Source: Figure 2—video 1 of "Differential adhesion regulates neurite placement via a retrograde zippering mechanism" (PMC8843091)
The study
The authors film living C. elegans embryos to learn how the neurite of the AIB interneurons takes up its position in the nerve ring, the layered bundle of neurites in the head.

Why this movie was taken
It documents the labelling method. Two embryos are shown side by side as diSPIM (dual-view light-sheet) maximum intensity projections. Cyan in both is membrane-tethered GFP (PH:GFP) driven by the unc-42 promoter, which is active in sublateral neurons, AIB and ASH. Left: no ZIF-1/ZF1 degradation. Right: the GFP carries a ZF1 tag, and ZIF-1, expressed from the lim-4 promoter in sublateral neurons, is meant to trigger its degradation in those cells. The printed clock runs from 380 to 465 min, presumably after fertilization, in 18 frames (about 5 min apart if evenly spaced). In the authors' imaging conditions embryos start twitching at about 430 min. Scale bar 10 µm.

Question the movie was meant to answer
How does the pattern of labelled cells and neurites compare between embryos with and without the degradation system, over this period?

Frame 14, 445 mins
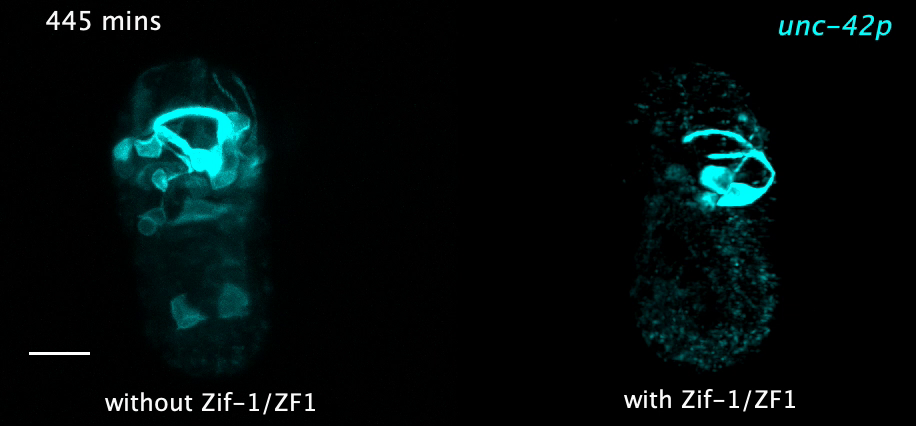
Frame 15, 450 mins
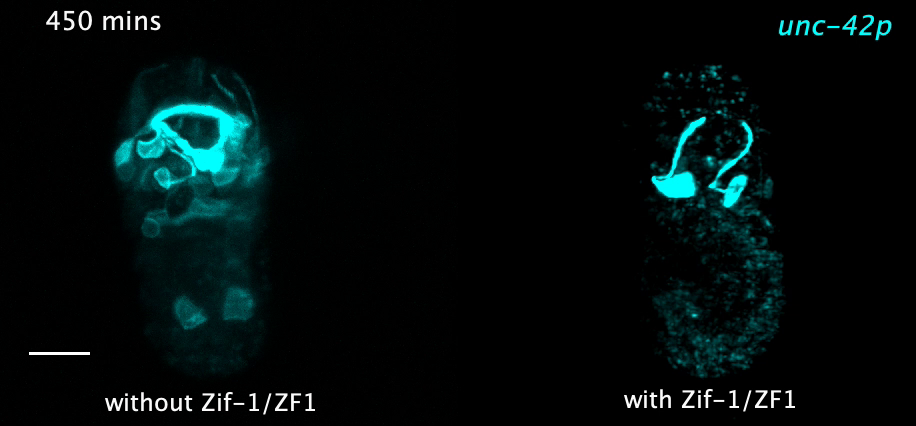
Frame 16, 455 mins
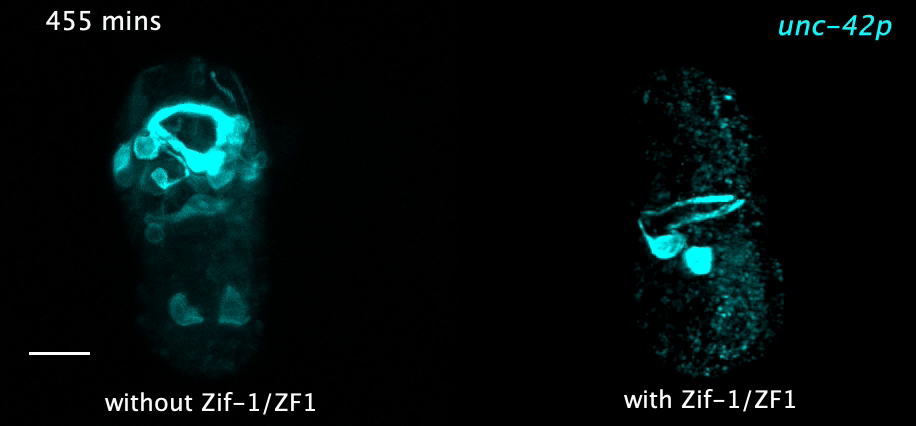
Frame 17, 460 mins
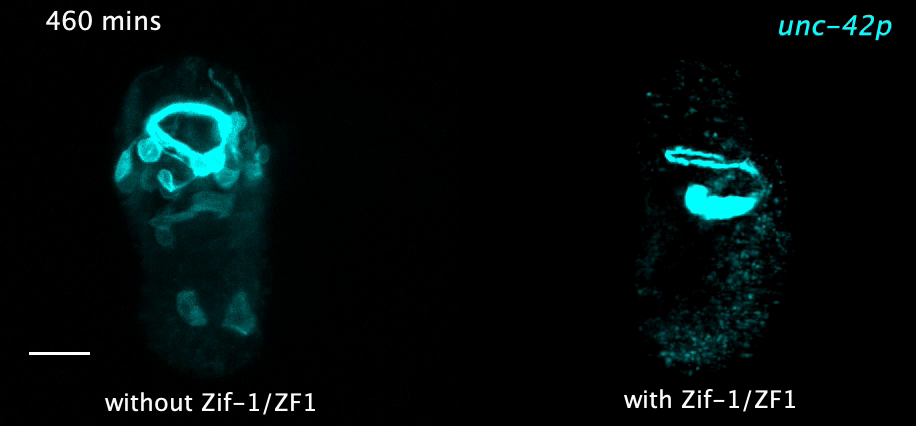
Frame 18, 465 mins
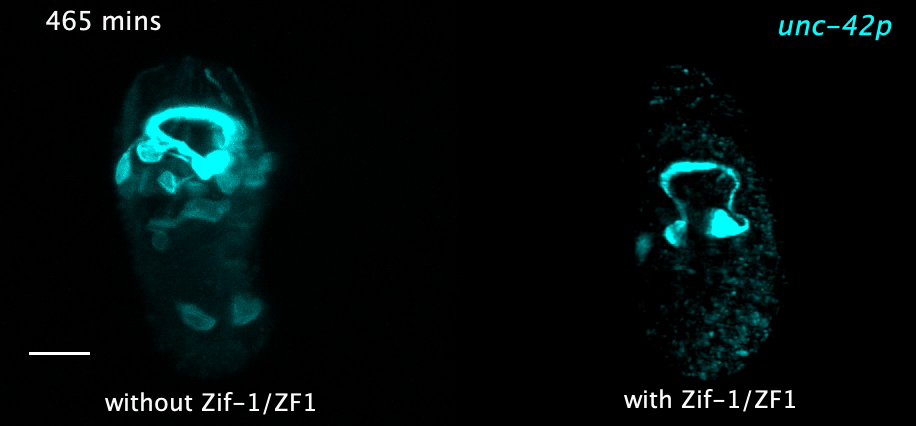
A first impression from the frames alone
The two AIB-like tips approach each other and close their gap within about 10-15 min. In the frames, the visible ends lie about 6 µm apart at 450 min, join in projection as a hairpin at 460 min and form a continuous arch at 465 min. The authors' 3D view cited in the notes leaves about 2.5-3 µm at 455 min. Projection can only shorten a gap, so the 450 min value is a minimum. Inference: both neurites advance and meet almost together, although they became conspicuous at different times. That would suggest a shared stop point, or a midline signal that synchronises the partners. Contact is not proven, and dim tips could extend beyond the visible ends.

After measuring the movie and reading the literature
Two nerve fibres meet at the dorsal midline
In the one worm embryo that can be followed, the left and right AIB fibres close a gap of about 6 micrometres within about 10 to 15 minutes, an ordinary step the authors already describe; they report that the fibres then grow on past each other rather than stopping.

What could not be tested comes first: there is one embryo, one 3D view before the meeting (455 min), only saturated projections at 460 and 465 min, and no perturbation. Contact, equal speed of the two tips and any signal between them are therefore inferred or open.

The nerve ring encircles the worm's pharynx, and the left and right AIB fibres grow up either side of it. In this embryo (1 of 1) the approach is real. At 450 min the visible ends lie 6.25 µm apart in projection, with nothing above noise between them. Main frame 16 (455 min) is the same volume as the authors' rotating Figure 2-video 7: correlation 0.974, against at most 0.61 for the other late frames. In 8 rotated views the gap is 3.3-3.75 µm and its middle equals local background, so no bridge is seen. At 460 min the ends join in projection and at 465 min there is one arch. The later volumes at 480, 505 and 520 min, possibly from other embryos, are closed in 3 of 3.

The interpretation divides. Near-simultaneous arrival is supported by this embryo and by the authors' words. A shared stop point is not: the paper says simultaneous outgrowth brings AIBL and AIBR to the dorsal midline, and its Figure 2 legend says they continue growing along each other past it, where the new part becomes the distal neurite. I tested overlap by summing signal across the arch. At 505 min a plateau about 7-8 µm long falls sharply at both ends, as two fibres side by side would give. Against that, one single fibre at 455 min already brightens several-fold towards its tip, and the 480 min profile is uneven, so this supports the authors' reading without proving it. The different moments at which the two cells light up concern the label, not growth.

The finding is in the source paper, which shows 455 min before and 480 min after the meeting. What is left is a narrower bracket, about 455-465 min, in one embryo.

Nor is such synchrony new to the nerve ring. PMC9213002 reports left and right SIAD and SMDD tips reaching the midline simultaneously beneath the ALA nucleus, with lengths within 2 µm, and says it is unclear whether the sides signal to each other. PMC5874040 suggests ALA may help set the meeting point. Deciding between active coordination and equal, independent growth would need many untwisted embryos and one-sided ablation. Interest is low.

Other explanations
1. Projection or roll makes the closure only apparent by 465 min (about 4%): frames 17-18 are projections and the embryo twitches; but the 455 min gap comes from a rotating view and 3 of 3 later volumes are closed. 2. GFP brightening reveals tips already present (about 5% as the main cause): brightness does rise, but the mid-gap signal at 455 min is at background; a very thin or unlabelled filopodium is not excluded. 3. Shared stop point at the midline (about 2%): contradicted by the authors' Figure 2C-F and legend, and the 505 min plateau fits overlap rather than end-to-end stopping, though the single bright neurite at 455 min weakens that brightness test. 4. A midline or contralateral signal that synchronises the partners: untested, no perturbation; independent growth at equal rates fits as well. 5. Different growth onset in the two cells: not shown, because only label brightness was measured.

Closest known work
PMC8843091 (source, opened): same neurons, same embryo at 455 min, same event. PMC9213002 (opened): by EM, left and right SIAD and SMDD tips reach the midline simultaneously at comma stage and meet beneath the midpoint of the ALA nucleus; left-right lengths differ by less than 2 µm; the authors say it is unclear whether signalling coordinates the sides. Same phenomenon and same open question, in pioneer neurons rather than AIB. PMC5874040 (opened): left and right sublateral bundles arrive dorsally and overlap, correlated with twitching; ALA may help define the meeting point; different neurons. PMC5253673 (opened): a movie follows labelled AWA, ASG, ASI and AIB into the nerve ring; no midline meeting in the passages read. PMC4764590 (opened): untwisting method; tracks ALA, AIY and CAN. Left as new: only a narrower time bracket (about 455-465 min) for AIB in one embryo.

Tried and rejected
Arch width and brightness in frame 18 as a test for two overlapping neurites: rejected, because the arch is saturated. Summed intensity along the arch: a clear plateau at 505 min, not decisive at 480 min, and one single neurite at 455 min reaches 1061 by itself, so it supports but does not prove overlap. Tip gaps from frames 11-14: rejected, viewing angle changes. Brightness onset as growth onset: rejected. Separate advance of each tip from 450 to 455 min: not measurable, because the embryo rolls between the frames. Searches for AIB midline arrival or contralateral stopping found only the source and the pioneer-neuron papers.

